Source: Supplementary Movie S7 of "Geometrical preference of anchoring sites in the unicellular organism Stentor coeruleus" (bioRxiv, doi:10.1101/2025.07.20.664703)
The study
The authors place single cells of the ciliate Stentor coeruleus, collected from a river in Japan, in thin agarose chambers with walls of designed shape. They film how the cells swim, change shape and attach to surfaces, and ask whether the geometry of the surroundings matters.

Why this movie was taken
It is one of a set (S5 to S7) showing one cell near chamber corners of different angles; this one has a 30-degree corner. The corner angles in these chambers are made by rod-like structures protruding along the outer edge. Untreated living cell, no fluorescent marker: brightfield under dim red light, used to avoid responses to light. The cell is the dark body; the chamber boundary appears as thin lines. Single panel. The methods give 4 frames per second for chamber recordings; the movie plays at 2× speed. No clock is printed, and the interval between frames of this file is not stated. Scale bar (white) 0.5 mm.

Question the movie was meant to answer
How does the cell move and interact with the chamber boundary around a 30-degree corner?

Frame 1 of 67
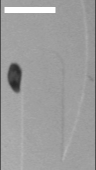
Stentor coeruleus is a single giant ciliate that alternates between swimming freely and sitting anchored by a posterior holdfast. In other work, rows of body cilia drive its swimming, the membranellar band around its broad anterior end draws in food when it is settled, and contractile myonemes shorten it within milliseconds (PMC9663998). A settled cell stretches into a trumpet that can reach a millimetre or more. Before anchoring, the cell must choose a site, and it probably uses mechanical contact with its cilia and cortex to do so.

The chamber tests whether geometry guides that choice: a round-tipped rod meets the curved outer wall in a narrow 30-degree wedge, which offers the cell two surfaces close together.

At this moment the cell is compact, about 0.3 mm long and 0.13 mm wide, so it is not in the extended feeding form. In the companion movies, steady swimmers are cones about 0.6 mm long with a thin tail, whereas cells that follow walls are short, lopsided and plump like this one. The shape therefore suggests a wall-following cell, perhaps a partly contracted one, though one frame cannot show how it moves. It lies beside the rod's far flank, near or touching it, with the rod between it and the wedge. Its blunt end, probably the anterior, faces the rod's rounded tip, and its tapered end, probably the holdfast end, points away. The individual cilia are not resolved, and the wedge is still empty.

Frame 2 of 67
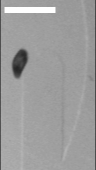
The cell is swimming: its tapered posterior end moves along with the rest of the body, so no holdfast is anchoring it. It advances about 0.15 mm, half its body length, with the blunt end leading. This supports reading that end as anterior and fits forward propulsion by the body cilia. Its length barely changes, so myoneme contraction does not explain the displacement. Swimming does not show whether the compact body was contracted earlier; a companion cell that contracted at a corner also swam on as a shorter body.

As it travels, the cell swings its front by roughly 20 degrees toward the rod, and its side now lies at the rod's rounded shoulder. It is probably following the boundary around the tip. Contact or near-wall flow could turn it passively, or cilia on the two sides could be beating unequally. Stentor also rotates as it swims, so a swing of this size might be part of a helical path; one step cannot separate these. The wedge remains empty.

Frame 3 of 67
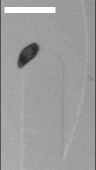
The cell keeps swimming and is rounding the rod's tip: it advances roughly 0.11 mm, slightly less than in the previous step, and its front swings another 20 to 25 degrees toward the rod. The anterior travels farther than the posterior, so the cell steers along an arc rather than drifting sideways. Its length stays near 0.28 mm, so the myonemes show no sign of a contraction and cilia are still the likely motor.

Two successive turns in the same direction strengthen the boundary-following reading a little, because a helical wobble should eventually reverse, although this may be only part of one cycle. About a third of the body now lies inside the rod's projected outline, by up to 0.07 mm. The cell is therefore right at the tip, probably riding partly over its edge, which may be low or sloped through the depth of the chamber. Touch is likely but its cilia cannot be seen making it.

The flank facing the rod is fairly straight while the opposite flank bulges. That may be a slight bend of the flexible cortex or the lopsided body of a wall-following cell. The posterior has left the rod's straight flank without attaching, and the wedge remains empty.

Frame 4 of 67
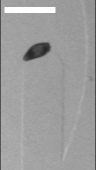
The cell is still swimming around the rod's tip and has now turned nearly broadside across it. Its body advances about 0.1 mm, and its axis rotates another 20 degrees or so the same way, bringing the turn since the first frame to roughly 65 degrees. The anterior sweeps farther than the posterior, as expected for a cell steering along an arc under ciliary power. A third turn in one direction further favours boundary following over a helical wobble, although a slow helix is not excluded.

Roughly half of the body now overlaps the rod's projected outline, by nearly 0.09 mm. The cell cuts across the rounded tip instead of keeping outside it, which fits swimming partly above or below a low or sloping edge. The chamber's third dimension thus matters to how it rounds the tip.

The rod-facing flank stays straighter while the outer flank stays bulged. That persistence favours a real asymmetry of the body and little rolling, and makes a brief change of view less likely. Body length is steady near 0.28 mm, so no myoneme contraction is evident. The anterior now looks squarely truncated, consistent with the frontal field bordered by the membranellar band, and it points toward the rod's near shoulder, beyond which the wedge is still empty.

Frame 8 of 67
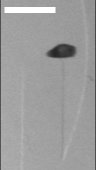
The cell interrupts its swim at the rod's tip, backs up slightly, then drives forward across the mouth of the wedge. It first slips back about 0.03 mm, with its front turning a few degrees away from the rod, and almost recovers that ground. It then advances about 0.1 and 0.15 mm in successive frames while swinging roughly 20 degrees toward the rod.

The pause happens while the cell lies across the tip, with about 60% of its body inside the rod's projected outline, by up to 0.1 mm. Touching or scraping over the edge is therefore a likely trigger for a brief weakening or reversal of the ciliary beat, as in other ciliates that back away after contact (PMC8208649). The cilia are not resolved, so a spontaneous pause is also possible. As the cell drives on, that overlap falls to about a fifth.

Body length stays near 0.28 mm, which argues against a myoneme contraction. The rear moves off freely, so the cell did not anchor.

Turning resumes along with forward motion, so the steering depends on active swimming, though a wall effect and a helical path both remain possible. The anterior has passed the rod's near shoulder and points at the outer wall, still about 0.1 mm away, rather than into the wedge.

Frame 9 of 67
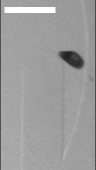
The cell turns sharply as it nears the outer wall, and its heading swings from almost straight at the wall to an oblique course toward the wedge. The body advances about 0.13 mm while its axis rotates roughly 35 to 40 degrees toward the rod, the largest turn between successive frames described so far. The posterior is carried along, so swimming continues without anchoring, and length stays near 0.27 mm, giving no sign of a strong contraction.

The anterior now has only about 0.02 mm of water between it and the wall. Unresolved cilia, especially the long membranelles, might bridge that gap, so touch or near-wall flow could be redirecting the cell. An unequal ciliary beat already under way is also possible. The total turn, now beyond 100 degrees in largely one direction, further weakens the helical-wobble reading.

The front looks rounder than before, suggesting some roll or bending. It has just dipped into the wedge's mouth but still points obliquely at the wall, not the apex.

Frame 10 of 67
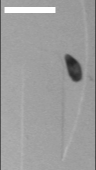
The cell completes its turn at the outer wall and swims into the mouth of the wedge, which its anterior half now occupies. Its axis rotates another 35 degrees or so, about as much as in the previous step, while the body advances roughly 0.09 mm. The anterior travels about twice as far as the posterior, so the cell is still steering along an arc under ciliary power, without anchoring.

The front stays about 0.02 mm from the wall and the outer flank now lies almost parallel to it. The cell made its fastest turns here rather than in open water, which favours the wall redirecting it by ciliary touch or near-wall flow. An unequal beat begun earlier remains possible.

Length holds near 0.28 mm, giving no sign of strong contraction. A paler cytoplasmic region now appears closer to the midline, hinting at some roll. The tapered posterior passes close to the rod's shoulder, so surfaces flank the cell on both sides, but the apex is still far ahead.

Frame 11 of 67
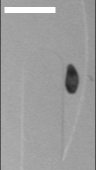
The cell now has its whole body inside the wedge and has largely straightened its course, swimming along the rod's inner flank. It advances about 0.1 mm while its axis turns only another 15 to 20 degrees, half the previous step. The posterior now travels nearly as far as the anterior, so the cell is moving more along its own axis than around an arc, still under probable ciliary power and without anchoring.

The turn eases as the cell leaves the outer wall (gap now about 0.06 mm) and comes within about 0.02 mm of the rod. This fits steering by nearby surfaces, with the rod perhaps checking further rotation, but an unequal beat that is simply ending would look the same.

Length holds near 0.28 mm, so there is no sign of contraction. The flank facing the rod now bulges too, suggesting body roll or relaxation of a bend. At its widest, the body fills about 60% of the wedge; the apex lies roughly 0.65 mm ahead.

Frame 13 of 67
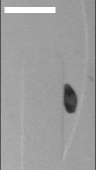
The cell swims deeper into the wedge along the rod and has stopped turning toward it. It advances about 0.09 and then 0.10 mm in successive frames, with the posterior keeping pace with the anterior, so probable ciliary propulsion continues without anchoring. The narrowing space has not yet slowed it.

Its axis tilts back about 5 to 7 degrees toward the outer wall, as its tapered posterior swings in against the rod. The rod-facing flank is now straight and within about 0.01 mm of the rod, perhaps touching. This supports the rod checking the earlier turn, although the small tilt could also be a helical wobble or ordinary body asymmetry.

Length stays near 0.29 mm, so neither contraction nor trumpet-like extension is evident. The body fills about three quarters of the wedge at its widest, and its anterior is about 0.03 mm from the outer wall. Cilia may therefore sense both walls at once, but contact is unresolved. The apex is still about 0.45 mm ahead.

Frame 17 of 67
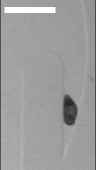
The cell slows sharply as the wedge closes on it, and by the end of the interval its body spans the space from the rod to the outer wall. After steps of about 0.1 mm, it advances roughly 0.045 mm and then only about 0.02 mm per frame. Its posterior still slides along the rod, so there is no sign of holdfast anchoring.

The slowing begins when about 0.01 mm of water is left on each side. The body then comes to fill about 95% of the wedge at its widest, leaving no gap that can be resolved, so contact with both walls is likely. Viscous drag or rubbing probably rises as both flanks meet the walls, and cilia pressed against two surfaces could beat more weakly or less effectively. Speed alone cannot separate drag from a sensory response, which might be an early step in choosing a site.

The front's outer flank lies nearly parallel to the outer wall while the other flank lies along the rod, so the cell is settling into the wedge's shape. The internal pattern changes little over the last steps, suggesting limited roll. Length stays near 0.29 to 0.30 mm, without clear contraction or extension. The apex remains about 0.34 mm ahead.

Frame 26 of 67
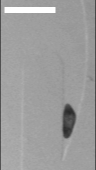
The cell keeps edging into the wedge and reshapes as it goes, with its leading end advancing about 0.13 mm and its posterior only about 0.09 mm. It therefore lengthens gradually from about 0.30 to 0.34 mm, the first clear extension in the movie, while narrowing slightly. The blunt front becomes a slimmer, rounded end between the converging walls.

In other work, Stentor extends as myonemes relax and cortical microtubule ribbons slide. That may be happening here, but ciliary thrust wedging a soft cell between the walls could also squeeze it longer. A roll could explain part of the changed front outline, but not easily the steady lengthening, and the internal pattern still suggests little rotation.

Forward creep fades to about 0.01 mm per frame, without an abrupt stop. Tighter confinement or a weaker ciliary beat fits equally well. The posterior still slides along the rod, so it has not anchored, and about 0.2 mm remains to the apex.

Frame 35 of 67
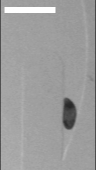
The cell stalls in the wedge and then backs out slowly, shortening as it goes. Its blunt end advances about 0.01 mm at most, pauses, then withdraws nearly 0.1 mm, leaving about 0.3 mm to the apex. The tapered posterior retreats about 0.07 mm along the rod, so narrow confinement alone has not led to anchoring.

The retreat starts between one frame and the next and at once holds about 0.01 mm per frame. Elastic recoil of a squeezed body should start fast and fade, so a switch to reversed or redirected ciliary beating fits better, perhaps triggered by touch at the front. In other work, Paramecium backs out of a dead end with unusually long backward swimming (PMC4052044).

The shortening, from about 0.34 to 0.315 mm, is spread almost evenly over the retreat because the front keeps withdrawing slightly faster than the rear. Its loss as the cell moves to wider parts of the wedge fits release from squeezing, although mild myoneme shortening remains possible; an all-out contraction does not fit. The outer flank still reaches the outer wall at its widest point.

The front becomes broader and rounder and eases away from the rod, while the posterior stays beside it. A shift in the dark cytoplasmic zones suggests some roll too.

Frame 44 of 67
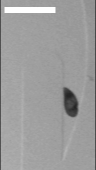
The cell keeps backing out of the wedge at a steady rate of just over 0.01 mm per frame, roughly a tenth of its forward swimming speed. Its blunt front has withdrawn about 0.12 mm, leaving a little over 0.4 mm to the apex, and the posterior about 0.10 mm. A retreat this sustained is hard to explain by elastic recoil, so reversed or redirected ciliary beating is the better candidate.

The cell also rolls as it backs up: a pale spot near the front appears on the rod side and shifts toward the middle, and then a notch with a dark band emerges on the outer flank. These may mark the oral pouch and the inward-curling membranellar band, although a local cortical fold could also make the notch.

The front swings about 10 degrees toward the outer wall while the pointed posterior slides along the rod without anchoring. Length falls only slightly, to about 0.30 mm, which the tilt and roll could partly explain.

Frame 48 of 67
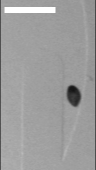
The cell backs out faster, then shortens in outline and swings its posterior off the rod, so it leaves this surface without anchoring. Its front retreats about 0.03 mm per frame, two to three times the earlier rate, which strengthens the case for reversed or redirected ciliary beating. The posterior first slides back, then nearly stalls and swings away, opening a gap of about 0.04 mm.

Apparent length falls from about 0.31 to 0.22 mm, mostly in the last step, while width stays near 0.13 mm. The body also darkens, especially at the rear, so the cell is probably pitching out of the focal plane and being seen partly end-on. Myoneme shortening may contribute, but contraction alone should have widened it.

The notch fades over two frames as the front narrows to a blunt point. This fits the oral region rolling out of view, although a relaxing cortical fold could look similar. Roll and pitch together suggest the cell is reorienting, with its front about 0.5 mm from the apex.

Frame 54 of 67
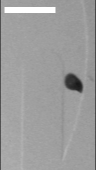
The cell turns around inside the wedge, so its anterior now faces the way out and its posterior points toward the outer wall. The dark posterior zone swings past the wall side in one direction, and the axis reverses by roughly 150 degrees. Asymmetric ciliary beating is the likely motor, perhaps with the walls as a pivot.

The outline becomes nearly round, about 0.15 mm across, in mid-turn, then regains about 0.23 mm in length. This supports pitching through an end-on view, although the slightly greater width leaves room for mild myoneme shortening.

Over the last two steps the blunt front moves about 0.09 mm outward toward the rod, while the pointed tail stays almost still, within about 0.01 mm of the outer wall. This is the first hint that the holdfast region may be catching a surface, about 0.7 mm from the apex. The tail could equally be tilting back into view or resting there briefly, so anchoring is unproven.

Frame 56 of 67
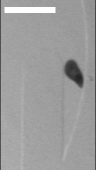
The cell levels out and begins to swim out of the wedge, and its posterior is not firmly anchored. The tail tip slides about 0.045 mm toward the opening in two steps of roughly 0.02 mm, staying close to the outer wall. This weakens the anchoring hint from the last note, although weak adhesion or friction could still be dragging the tail.

The front travels farther, about 0.05 and then 0.08 mm, so apparent length recovers from about 0.23 to 0.29 mm, close to the earlier swimming length. The body also becomes paler while its width stays the same, as expected when a cell seen partly end-on tilts back into the chamber plane. A contracted cell that was lengthening again should have narrowed, and a companion cell that did contract had widened clearly and stayed shorter afterwards. Myoneme relaxation can therefore have added little.

The axis turns about 15 degrees toward the exit, probably through forward ciliary beating. One flank stays near the rod and the tail near the wall, so either surface may be guiding the cell outward.

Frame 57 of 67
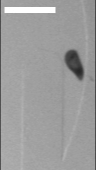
The cell picks up speed and swims out through the mouth of the wedge, with its anterior now level with the rod's rounded shoulder or slightly past it. The front advances about 0.10 mm, close to the cell's earlier free-swimming steps, so forward ciliary beating has probably largely recovered. The posterior now travels about 0.07 mm, roughly three times its previous step. It slides freely alongside the outer wall, which makes firm holdfast attachment very unlikely and leaves little evidence for a sticky tail.

The front still outpaces the tail, and apparent length rises from about 0.29 to 0.31 mm. The cell may be finishing its tilt back into the chamber plane, or its myonemes may be relaxing slightly. Its dark and pale cytoplasmic zones keep nearly the same arrangement, suggesting little roll.

The axis turns only about 5 degrees, bringing the body closer to parallel with the outer wall. This fits guidance by that wall, but simply swimming straight out would look similar.

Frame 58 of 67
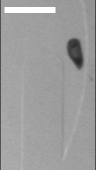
The cell is now swimming freely out of the wedge, and for the first time in this exit its posterior keeps nearly full pace with its anterior. Both ends advance about 0.11 to 0.12 mm, matching much of the earlier free swimming, so forward ciliary beating has probably recovered. The tail, now about 0.9 mm from the apex, shows no trace of drag or holdfast adhesion.

Length steadies at about 0.31 mm, so the apparent lengthening has ended. A cell that has finished levelling out would look like this, but so would one whose myonemes have finished relaxing.

The axis turns about 10 degrees but still leans roughly 15 degrees off the outer wall, front outward. The front swings toward that wall while the tail eases slightly away, and the anterior has cleared the rod's tip. This favours outer-wall guidance a little, although a gentle turn driven by unequal ciliary beating remains possible. The internal pattern hardly changes, so the cell has rolled little.

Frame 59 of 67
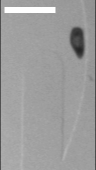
The cell swims on past the rod's tip at an undiminished pace and closes in on the outer wall. Its front advances about 0.11 mm and its tail about 0.10 mm, so forward ciliary beating is probably steady and nothing holds the posterior. Only the tail is still level with the rod's rounded tip, which leaves the outer wall as the one surface close beside it.

The anterior's gap to that wall shrinks from about 0.06 to 0.02 mm, and the flank now runs nearly parallel to it. The body tilts slightly away from the wall yet moves toward it, partly sideways to its own axis. Near-wall flow or unequal beating could cause this drift, but so could a helical path or an asymmetric body whose outline misrepresents its swimming axis. Wall-following gains some support, though contact remains unresolved. Length holds near 0.31 mm and the internal pattern barely changes, so neither contraction nor much roll is evident.

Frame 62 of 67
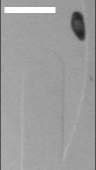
The cell brakes as its flank comes up against the outer wall, with its front slowing from about 0.085 to 0.05 and then 0.02 mm per frame. The posterior slows in parallel (about 0.09, 0.06 and 0.025 mm) and moves slightly farther than the front, so a holdfast tether is not what is stopping it. The braking coincides with the rear flank's last 0.01 mm or so of clearance disappearing, so contact is likely. A weaker or partly redirected ciliary beat triggered by touch, or extra drag at the wall, could each slow the cell. A spontaneous pause like the one at the rod's tip is also possible.

The axis turns about 5 degrees away from the wall, which itself curves inward ahead of the cell. The flank therefore stays nearly parallel, with its rear part at the wall, and this supports wall-following. Length falls slightly, from about 0.31 to 0.29 mm, while the tail becomes blunter. Mild myoneme shortening or a small pitch or roll could cause this; no strong contraction is evident.

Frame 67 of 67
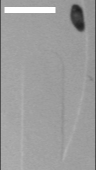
The cell slows to a creep along the outer wall but never quite stops, and it speeds up a little at the end. Its tail moves about 0.015 mm per frame, slows to about 0.01 mm, then covers roughly 0.035 mm in the last step. The whole cell keeps sliding forward, so the posterior is not firmly anchored. A weakened ciliary beat that begins to recover fits best. The pickup comes while the rear flank still lies at the same wall, which argues against drag alone, but one faster step does not prove renewed swimming.

Length falls slightly further, to about 0.27 to 0.28 mm, about half of it in the last step as the tail moves farther than the front, while the posterior grows darker and blunter. Mild myoneme shortening or a small pitch could do this.

Over the movie, the cell followed the rod into the wedge, wedged itself between the walls, backed out, turned and left along the outer wall, without visibly anchoring or forming a trumpet. It may have been exploring for a site, but one visit cannot show whether the 30-degree corner favours or discourages attachment.

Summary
Stentor probably swims by ciliary beating, steers near surfaces and, in other work, anchors by a posterior holdfast. This cell is a wall follower by its authors' legend, and its short, lopsided body (about 0.3 mm) and slower pace match wall-following cells in companion movies rather than the 0.6 mm steady swimmers. If each frame is one 4-per-second recording frame, as a companion movie's clock shows for that file, the movie spans about 17 s and 0.1 mm per frame is about 0.4 mm/s; this file's own interval is not confirmed.

The cell rounds the rod's tip, partly overlapping its outline and pausing with a small backslip there (frames 2–8), then turns sharply at the outer wall into the wedge (9–11). It swims in at about 0.1 mm per frame, slows as its body comes to span the space from wall to wall (14–17), and lengthens from about 0.30 to 0.34 mm while creeping to about 0.2 mm from the apex (frame 26). It then stalls and, from about frame 29, backs out, mostly at about 0.01 mm per frame and faster toward frame 48, which probably needs reversed or redirected ciliary beating. It turns around, apparently by pitching through an end-on view (48–54), and leaves anterior first (56–59). Finally it slows to a creep as its flank meets the outer wall (60–67). The posterior never anchors firmly, no trumpet forms, and no strong contraction is evident.

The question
The movie answers partly. It shows clearly how this cell moves: along boundaries, into the corner until both flanks reach the walls as far as the image resolves (about frames 17–40), backward along the rod (29–47), around (48–54), and out beside the outer wall (56–67). It also shows that the cell neither reached the apex nor anchored during this visit.

What the cell senses is less clear. Contact is likely where no gap can be seen, but cilia are unresolved, so touch, near-wall flow, drag and spontaneous changes in beating cannot be separated. In earlier work, cells entering a crescent-shaped dead end went back and forth and sometimes swam backward before adhering (PMC9663998), so a retreat is not a rejection. One visit by one cell cannot show whether a 30-degree angle favours or discourages attachment; that needs many cells, longer recordings and the other angles.

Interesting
1. The cell backs out for many frames, far more slowly than it swam in, and the retreat begins at a steady pace rather than as a fading recoil. This could be a prolonged avoidance response to touch at the front, like the long backward swimming of Paramecium in a dead end (PMC4052044), or weak reversed beating against wall drag. Backing out is certain; its cause is not. High-speed imaging of cilia with calcium imaging could test it.

2. The cell lengthens while creeping inward and loses most of that length gradually as it first backs out. The wedge may passively squeeze a soft cortex, or the cell may actively begin to extend. I moderately favour squeezing, because the body spans the wedge and its length follows its depth there. Free elongation from cone to trumpet also takes about 100 s (PMC9663998), far longer than this change if frames are 0.25 s apart. Varying wedge width and agarose stiffness while imaging cortical ribbons and myonemes would help.

3. The cell reverses direction inside the wedge, where the gap is about 0.2 mm and so narrower than its length, while its outline shortens to nearly round. Tipping through the chamber's depth could let it escape a space too narrow for an in-plane turn. Pitching is likely: the outline shrinks and darkens without the clear widening seen when a companion cell contracts, and the full length soon returns. Mild contraction is not excluded. Side-view imaging and shallower chambers would test whether depth is needed.

